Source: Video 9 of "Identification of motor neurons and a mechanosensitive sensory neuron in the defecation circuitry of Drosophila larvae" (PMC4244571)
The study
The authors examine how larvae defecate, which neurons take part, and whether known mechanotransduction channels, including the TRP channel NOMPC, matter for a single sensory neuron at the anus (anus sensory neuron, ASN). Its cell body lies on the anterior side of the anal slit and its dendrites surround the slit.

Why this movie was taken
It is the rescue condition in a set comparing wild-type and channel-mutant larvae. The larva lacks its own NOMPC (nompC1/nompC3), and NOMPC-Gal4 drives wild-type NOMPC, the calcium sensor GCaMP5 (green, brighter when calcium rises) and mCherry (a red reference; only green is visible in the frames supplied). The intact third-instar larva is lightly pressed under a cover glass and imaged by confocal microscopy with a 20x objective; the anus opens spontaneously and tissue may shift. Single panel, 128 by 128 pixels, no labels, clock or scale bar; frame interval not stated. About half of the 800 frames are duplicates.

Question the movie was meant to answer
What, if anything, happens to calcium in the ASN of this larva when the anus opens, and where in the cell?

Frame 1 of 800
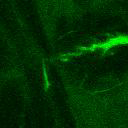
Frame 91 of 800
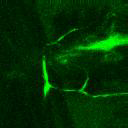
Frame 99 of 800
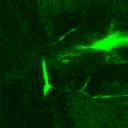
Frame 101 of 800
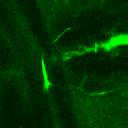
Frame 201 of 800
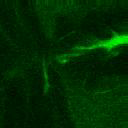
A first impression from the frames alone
A wide early swelling of the slit leaves the ASN silent, while a similar later one fires it. Seen: near frame 23 the slit's band is thick and the dendrite beside it lies outward, yet the cell body and fork stay near baseline. At frame 91 a comparable deformation comes with strong calcium in the whole cell. Inference: wall displacement alone is not sufficient. The ASN may need a minimum stretch speed, a particular strain direction or time to recover from earlier activity, or it may separate expulsion from smaller gut pressure waves.

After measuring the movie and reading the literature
Brief small anus swelling without sensory neuron firing
In one fly larva, one brief partial swelling moved the walls of the anus about as far as at the start of the five real openings, yet gave no clear calcium signal in the neuron that reports anus opening; why is untested.

The needed tests, strain in depth and matched probe stretches, cannot be run on this movie. What follows is one silent event in one larva, set against five openings that all fired.

The swelling near frame 23 is real. The slit's bright band thickens, the dendrites on both flanks shift outward, and within about two seconds they return. The lower dendrite moves about 4 pixels. The cell body stays within 7% of baseline, while the openings raise it by 156-206%. A slight rise at frame 25 appears in one region of interest and not in another, so a very small response is not excluded. Lost focus is unlikely to hide a large one, because calcium decays over tens of frames and the cell stays visible.

The swelling resembles the moment when calcium starts to rise, not the full opening. Tracked displacement exceeded that of four of five onsets; a smoothed measure exceeded two of five; band width exceeded all five. Relative band area says the opposite: 1.24 times rest against 1.33-1.42 at every onset, and 1.7-2.1 when fully open. The displacement lasted two to four unique frames, against seven or more.

I favour a started but uncompleted opening, too small or too short for the neuron, at about 45%. In two of six wild-type openings the flanks clearly bulge for one or two frames before calcium rises. Against it, calcium in the five openings began almost as soon as the wall moved, so neither a size nor a duration threshold is cleanly shown. Unseen posterior or deep dendrites may not have been stretched. Recent activity is also open: the neuron starts slightly bright, but no earlier opening is recorded. The first reader's minimum speed fits poorly, since the silent movement was as fast as most openings, although one measure puts opening 1 faster.

The source paper does not discuss the event in the passages read. Its Figure 6B trace matches this movie by eye; the swelling falls on an unmarked notch at about 5 seconds, and arrowheads mark only firing openings. None of three other movies shows an isolated silent swelling; the nompC mutant cannot test it. Stretch thresholds in another larval neuron are published (PMC11418168), so the kind of finding is known.

Seen: one brief wall movement without a clear calcium response. Untested: the cause. It justifies a probe experiment varying size, duration and rest, and no wider claim.

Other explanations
(a) Different geometry or depth: the visible flanks moved but unseen posterior or deep dendrites did not. For: the right part and outer wall dilate far more in openings; one plane, cropped field. Against: both dendrites in view moved outward. Untestable here; about 25%.
(b) Recent activity (adaptation or refractoriness). For: soma and fork start above baseline (soma 110 to 101, fork 66 to 60 over frames 1-17) while the cuticle stays flat; Figure 6B starts near +15%, so an opening may have ended before the recording. Against: after opening 1 the fork was back near 57 while the soma was still raised, so the start is not a clean calcium tail; no earlier opening is recorded. Untestable here; about 20%.
(c) Minimum stretch speed (first reader's idea). Against: the largest step was about 3.5 px per kept frame against about 2.0-3.3 in the openings by tracking; by the smoothed ridge 2.1 against 3.3, 1.8, 1.9, 2.1, 1.7, where opening 1 was faster. A simple speed minimum does not fit 4 of 5 openings well; about 4%.
(d) Focus, registration or missed calcium. For: fork and cuticle dim at 21-23, showing tissue shift. Against: the same dip occurs at frame 87 just before firing; soma and dendrites stay visible; calcium decay lasts tens of frames, so a large response would show at frames 25-35. About 4%.
(e) Active discrimination of expulsion from gut pressure waves: no separate evidence; about 2%.

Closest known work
Nearest: PMC4244571 (source, opened in passages): same neuron and movie; treats firing as following opening and does not analyse stimulus size. Left as new: one measured swelling that reaches onset-size displacement without a response.
PMC11418168 (opened in passages): larval chordotonal neurons fire transiently with measured velocity or acceleration thresholds. Same: a thresholded larval stretch sensor. Differs: another cell type, electrical recording, controlled pulls; our silent movement was not slow.
PMC4506125 (opened in passages): dbd neurons give dynamic then static receptor potentials to stretch, Piezo-dependent. Differs: cell, channel, controlled stimulus.
PMC7920550 (abstract opening only): Piezo neurons of the adult anterior gut and crop respond to distension.
PMC3878553 (abstract opening only): ALA in C. elegans as a high-threshold mechanosensor.
Eight searches returned no later study of ASN thresholds or partial openings.

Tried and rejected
Measures disagree: relative band area says the silent event was smaller than every onset; tracked displacement, half-height width and absolute area gain do not. Patch tracking of the band's lower edge and outer right wall failed in openings (jumps, low correlation) and was discarded. The soma centroid moved with brightness, so was not used. The bump at frames 521-537 was considered as a third silent swelling and dropped (ridge 0.75 px, band unchanged). The >2 px duration counts for the two small bumps in a check run into the next opening or a short window and were ignored; openings 4-5 were cut off there, so a check is used. In Video 10 apparent soma dips at frames 36 and 72-73 were tissue shifts; tracked soma used instead. Absolute dendrite position as a threshold was rejected because the resting position drifts outward by about 3 px over the registered movie.

